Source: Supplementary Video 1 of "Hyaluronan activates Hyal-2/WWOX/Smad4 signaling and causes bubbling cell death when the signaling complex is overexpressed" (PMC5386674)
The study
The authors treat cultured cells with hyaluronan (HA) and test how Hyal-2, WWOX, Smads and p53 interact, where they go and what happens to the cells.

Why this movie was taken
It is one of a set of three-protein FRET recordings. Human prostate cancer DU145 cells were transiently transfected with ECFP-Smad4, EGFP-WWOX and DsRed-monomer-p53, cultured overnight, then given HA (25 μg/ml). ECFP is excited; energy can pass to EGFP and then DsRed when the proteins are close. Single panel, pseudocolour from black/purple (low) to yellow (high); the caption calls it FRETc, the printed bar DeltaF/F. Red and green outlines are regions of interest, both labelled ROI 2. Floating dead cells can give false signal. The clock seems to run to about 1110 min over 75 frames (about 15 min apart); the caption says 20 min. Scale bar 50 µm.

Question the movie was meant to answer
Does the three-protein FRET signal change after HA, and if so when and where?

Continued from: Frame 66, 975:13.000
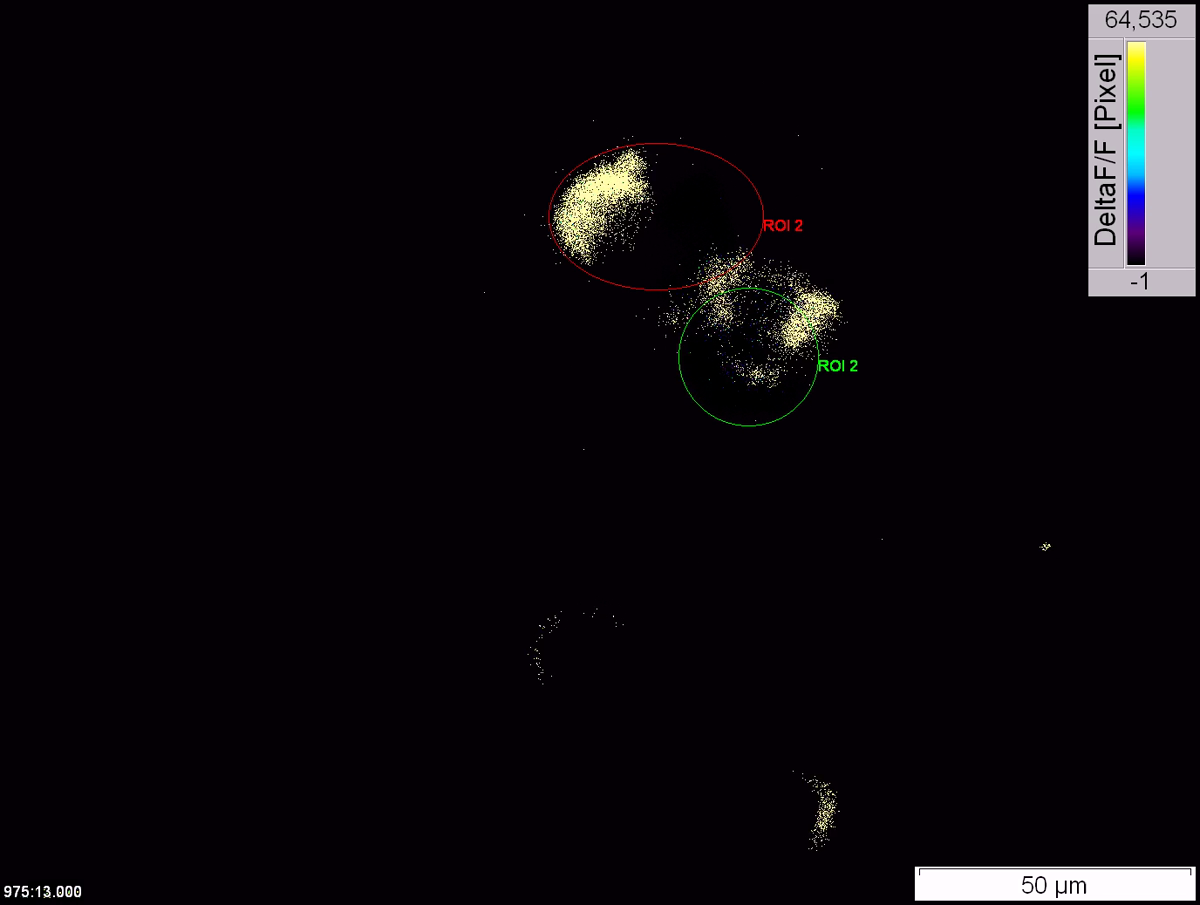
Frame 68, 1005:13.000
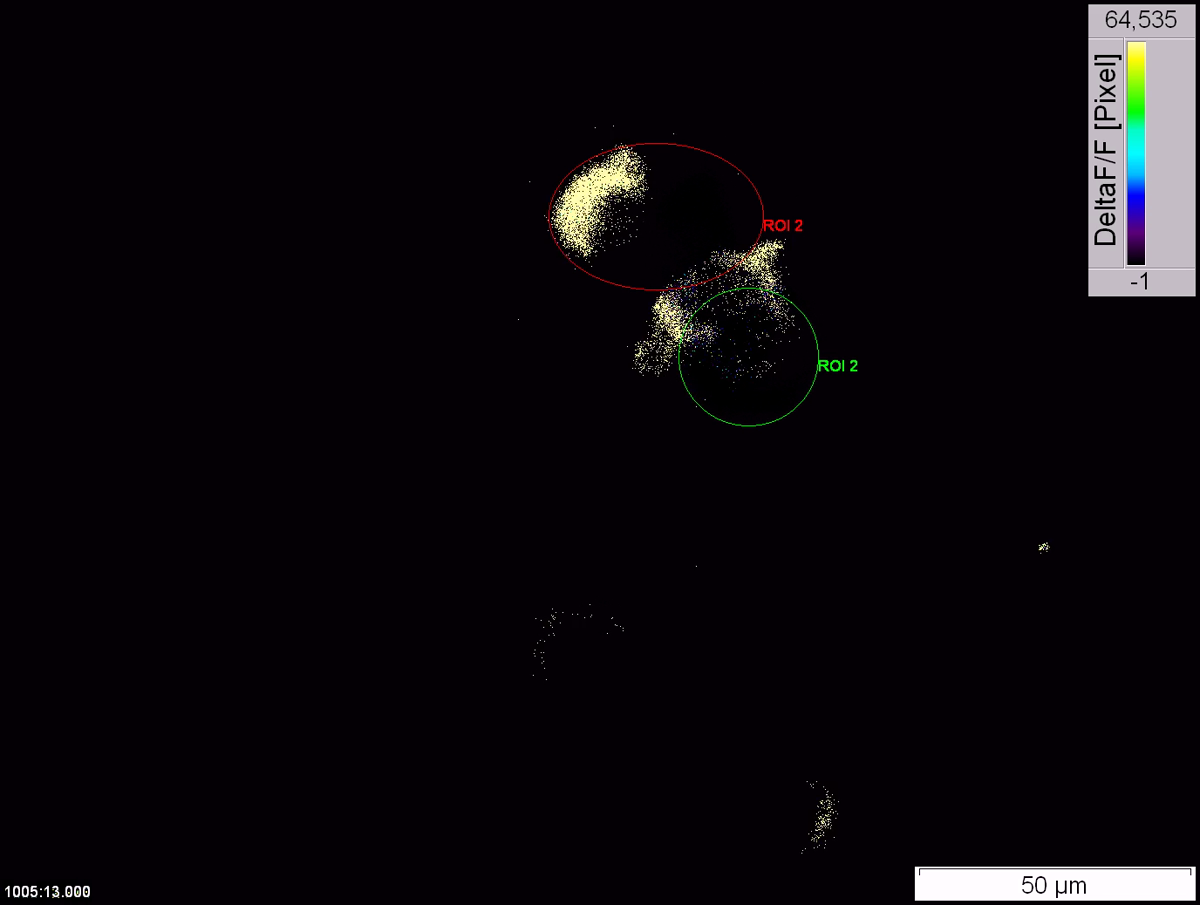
The round-region cell first draws back from the oval-region cell, then pushes toward it and its own former band flank, changing shape as it moves. By 990 min it loses its neighbour-facing patch, while its opposite-flank patch stretches into a band with a small cap. By 1005 the cap has shifted roughly 8 µm and the inner arc, now sparse, about 5 µm in a similar direction. A patch extends several micrometres beyond the former band flank, with a side lobe next to it. Matched bright field shows that the patch is the cell's own edge and the lobe is the attached rounded body, while a large clear bleb on the opposite side carries no signal. A displaced cell spreading unevenly explains this better than independent Smad4–WWOX–p53 assembly sites.

Some low values now lie outside the round outline, between the cells. The outline is therefore an imperfect guide to the starting footprint, which weakens my baseline argument, although the neighbour could have supplied baseline signal there.

The oval-region cell's crescent thins inside and shifts at most about 1 µm outward, so there is no clear complex build-up. Its outline still catches the neighbour's signal, so its averaged trace remains contaminated.

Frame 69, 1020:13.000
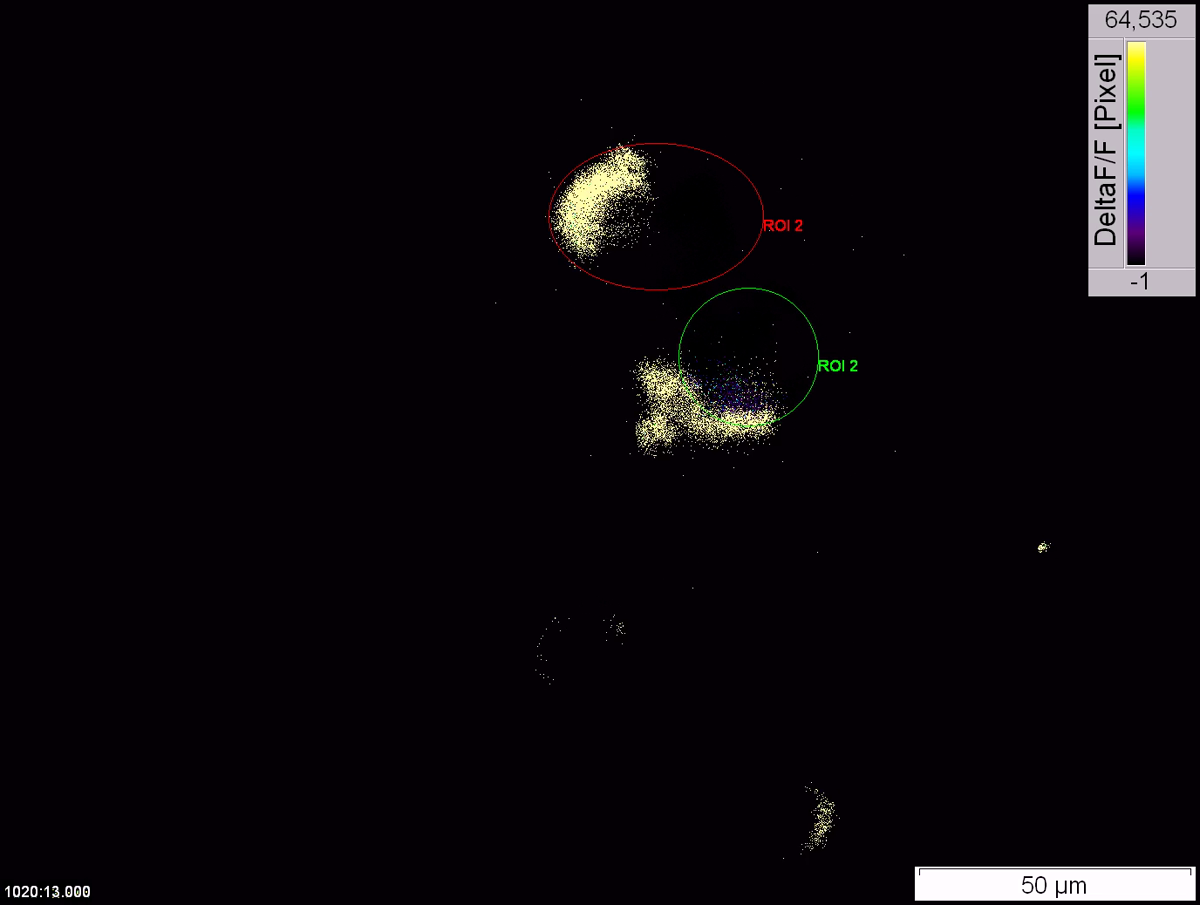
The round-region cell swings away from the oval-region cell, carrying its shape with it, so movement again explains the change better than Smad4–WWOX–p53 complexes dissolving and reforming. Its flank patch and side lobe both travel about 11–13 µm in nearly the same direction, and matched bright field shows the cell body moving roughly 9–11 µm with them. The neighbour-facing arc and cap disappear and a dense rim lines the far margin. Low values sit just inside that rim, and the vacated part of the footprint falls slightly darker than background, as expected where baseline signal has been lost.

The lobe is the attached rounded body, about 10 µm across, which rides along beside the flank and now shows denser three-protein signal. It contains granules and outlasts the clear blebs around the cell. A broad clear bleb rises meanwhile from the side facing the oval-region cell and stays dark, so bulging membrane alone does not create the signal.

The oval-region cell's crescent shifts inward by at most about 1 µm. Its outline no longer catches the neighbour, so its averaged trace could fall without its own complexes separating.

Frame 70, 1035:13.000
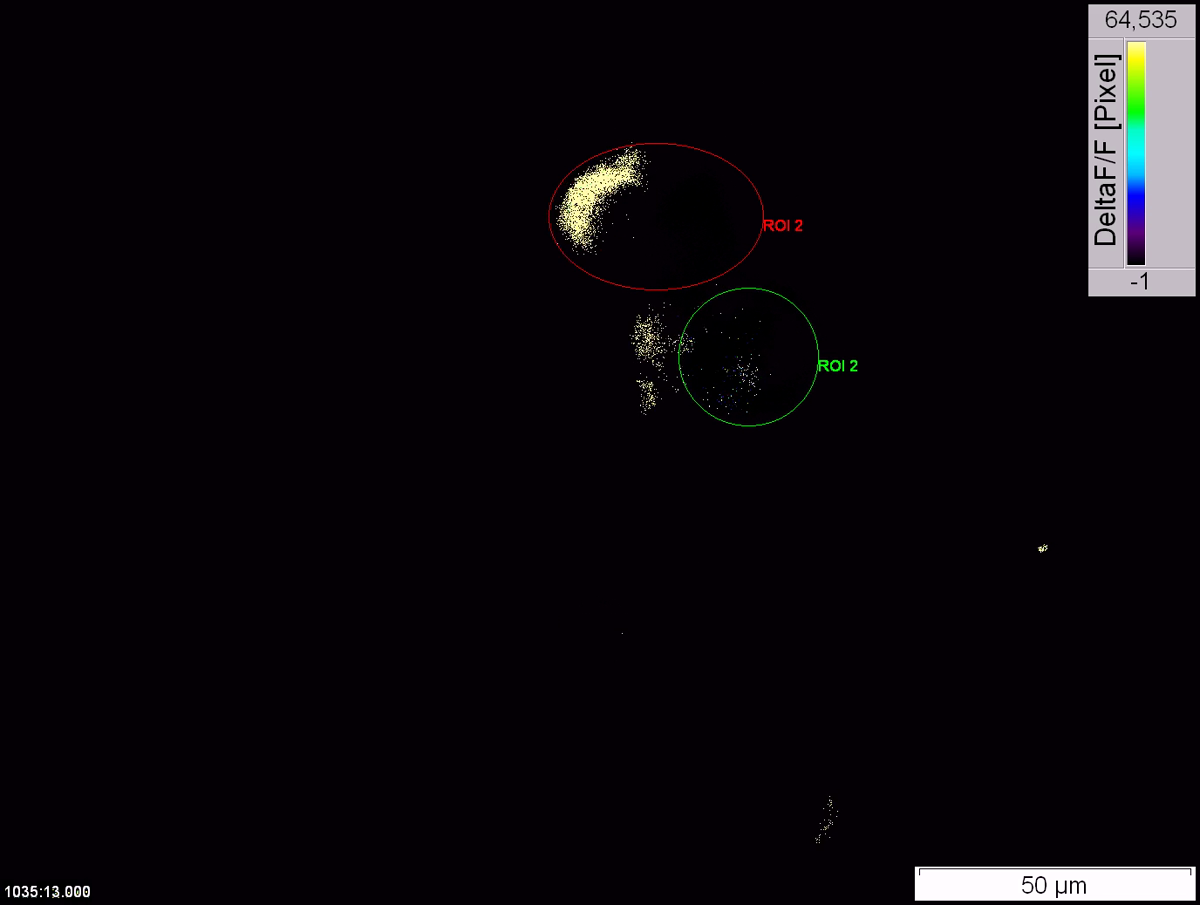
The round-region cell swings back toward the oval-region cell and largely re-covers its starting position, while both cells lose detectable signal. Its flank patch and side lobe move together by about 6–7 µm, keeping their spacing, while the dense far-margin rim vanishes and scattered, mostly weak signal appears farther inside the footprint. Matched bright field shows the cell body returning by roughly 4–6 µm, with the rounded body still attached as the lower of the two spots.

Movement does not explain all the loss. The patch and lobe become sparse although they still lie outside the starting outline, where a low baseline should keep them bright. Meanwhile the oval-region cell's crescent narrows and loses its inner scatter, and distant patches fade or disappear. The bright-field view stays sharp, so this synchrony points to fluorescence detection or processing, as at 300 and 480 min, rather than focus or Smad4, WWOX and p53 separating everywhere at once. The dip also spoils this recentring as a test for a true HA-induced gain.

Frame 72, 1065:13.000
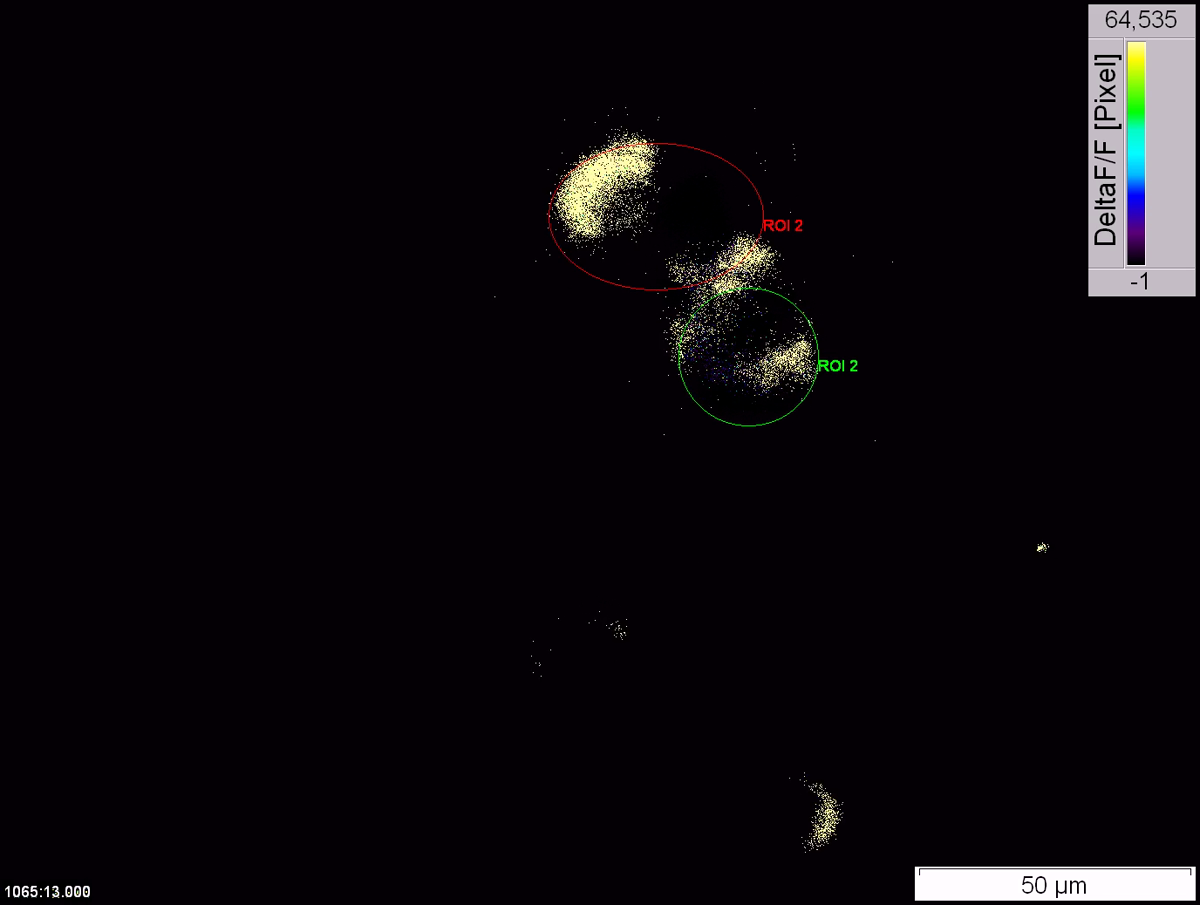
Both cells regain detectable signal together by 1050 min, along with a distant patch, so the 1035 min dip probably came from fluorescence detection or processing rather than Smad4, WWOX and p53 separating. Stray specks also increase by 1065, so the brighter signal is not good evidence of new complexes.

The round-region cell meanwhile shifts away from its former band flank, emptying it and lighting its opposite flank and neighbour-facing side by 1050. By 1065 the opposite-flank signal lies back inside the outline, while signal on the neighbour-facing side extends about 8–10 µm farther and reaches into the oval region. In matched bright field the denser part of that signal is the cell's own margin stretching toward its neighbour. The weaker part is the attached rounded body, which has moved into the gap and lies close to both cells. Low values again mark the starting footprint.

The oval-region cell's crescent thickens and moves about 2 µm along its outer side. Its outline again catches signal near the neighbour, so its averaged trace cannot establish a true HA-induced FRET gain.

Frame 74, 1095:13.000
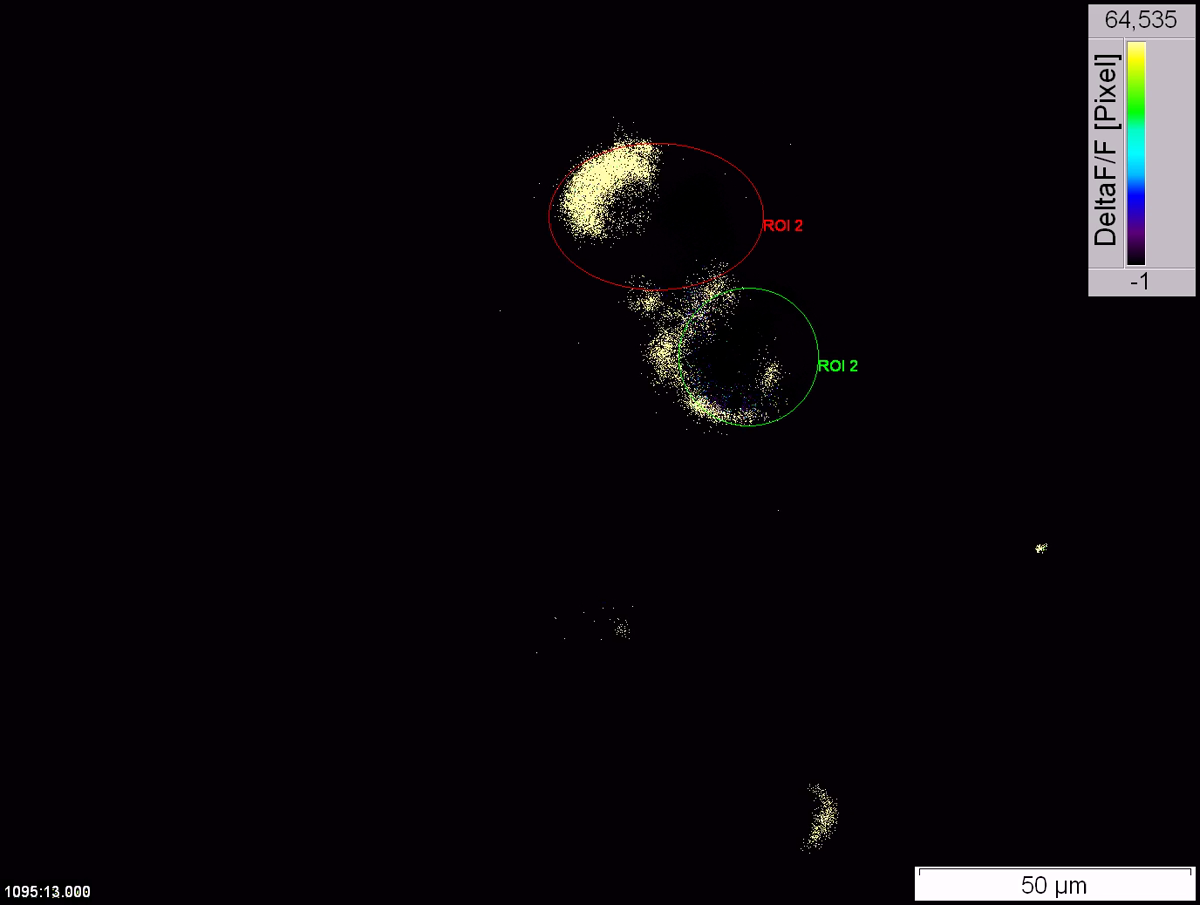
The round-region cell swings away from the oval-region cell and back toward its former band flank, slowly at first and then faster. By 1080 min its patches shift about 3 µm, the opposite-flank patch thins, and signal builds just outside the former band flank. By 1095 the two neighbour-facing patches move together by another 6–7 µm, and a new rim lines part of the far margin. Low values lie inside that rim, so cytoplasm displaced over its original footprint explains the pattern better than new Smad4–WWOX–p53 complexes.

Matched bright field shows that the smaller neighbour-facing patch is the attached rounded body and the larger one the cell's own margin. They move together while the oval-region cell barely changes, so neither belongs to it. The rounded body lies against or very near the oval-region cell at 1080 min, but the main cell bodies stay apart.

The oval-region cell's crescent tightens and withdraws by less than about 1 µm. Beside it lies an area darker than background, as expected where a cell has left its starting position. Near the end of the recording, a true HA-induced FRET gain is still not separable from movement in either cell.

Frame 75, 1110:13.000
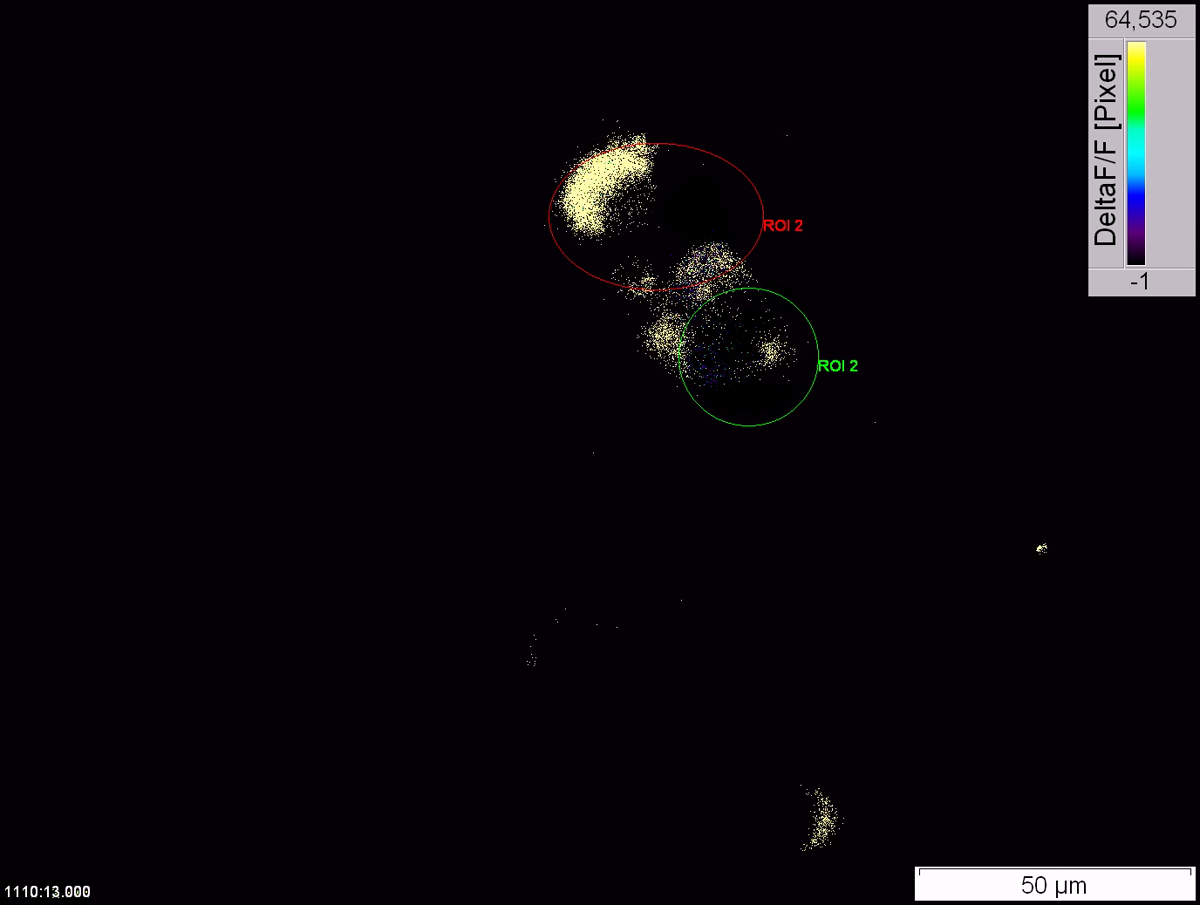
The round-region cell swings back toward the oval-region cell, reversing its last displacement as the recording nears its end. The outer-flank patch, the small spot inside the outline and the two neighbour-facing patches all shift about 3–5 µm the same way, while the far-margin rim disappears and leaves a strip slightly darker than background. The smaller neighbour-facing patch is the attached rounded body, still beside the oval-region cell in matched bright field. One cell and its attached body moving together explain this better than Smad4–WWOX–p53 complexes separating at one edge and forming at the other.

The larger neighbour-facing patch broadens into a dome about 10 µm wide inside the oval region; bright field shows the round-region cell's own margin there. Its mixed low and high values may reflect baseline signal left by either cell. It again contaminates the oval region's averaged trace. The cell still puts out clear, signal-free blebs and has not collapsed, so it has probably stayed alive through more than 17 h of blebbing.

The oval-region cell's crescent moves outward by less than about 1 µm. Without a stationary cell, donor and acceptor images or an untreated control, this movie cannot show that HA increased three-protein binding.

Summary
Two neighbouring DU145 cells carry ECFP-Smad4, EGFP-WWOX and DsRed-p53. Energy should pass along the three-protein chain only when the fluorophores lie within about 10 nm of one another. In other work, HA engages Hyal-2, which can join WWOX and Smad4 and move toward the nucleus (PMC5138198). Hyal-2 is untagged here.

Signal stays near zero through 30 min, steps up in both cells at 45 min and gathers into patches by 75 min. The oval-region cell's signal moves outward to about 630 min, when matched bright field shows it rounded and parted from its neighbour; a dense crescent then stays nearly fixed. The round-region cell's signal swings between opposite flanks until 1110 min. Bright field confirms a rounded body that often moves 5–11 µm within 15 min and blebs from about 45–75 min to the end. Most blebs are clear and carry no signal, but a rounded body about 9–10 µm across, attached from 795 min, does. Shared dips at 300, 480 and 1035 min, and complete loss at 420 min, occur without loss of bright-field focus and probably reflect detection or processing.

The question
The movie answers this only partly. The displayed signal changes at 45 min and persists, mainly in crescents at cell margins, but this does not show that HA increased Smad4–WWOX–p53 proximity. The first three frames probably set the baseline: recordings that, by file order, are the unfused-fluorophore and dominant-negative WWOX controls step up at the same frame, though more weakly. Cytoplasm entering empty space would then score as a huge gain. Dark vacated areas, patch shifts matching the moving body (975, 1020 min) and scarce strong signal near recentring (705 min) favour that reading. A FRET overlay on the bright field also brightens by 60 min, so some real gain is possible, but it nearly vanishes in single frames (375 min) when ΔF/F does not. A review from the same field reports that this trio associates after HA, over more than 7 h, with membrane blebbing but no death (PMC5864757); blebbing is visible here, its cause is not. Nuclear entry cannot be judged, and the oval region's average catches its neighbour's signal at 975, 1005 and 1110 min. An untreated control, separate donor and acceptor images and cell tracking are needed.

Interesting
1. The round-region cell rocks and blebs for over 17 h without leaving. Cortical contraction on a loose attachment could drive both. I am confident of the movement and blebbing, and unsure whether HA, the overexpressed proteins or imaging stress causes them. Untreated and tag-only cells, myosin or ROCK inhibition, and a death marker would test this.

2. The attached rounded body contains granules, carries three-protein signal and lasts at least 5 h, unlike the clear blebs. It may be a bleb that filled with cytoplasm and failed to retract, or a cell fragment. My confidence in its identity is low. Membrane, actin and DNA dyes would separate these.

3. A distant crescent, faint at 600 min, is clearer at 840, 1005 and 1110 min. In bright field it lines the outer rim of another cell, so crescents could be a general sign of small shape changes or displacement. My confidence is moderate. A cytoplasmic marker that does not bind these proteins should show the same crescent if movement makes it.

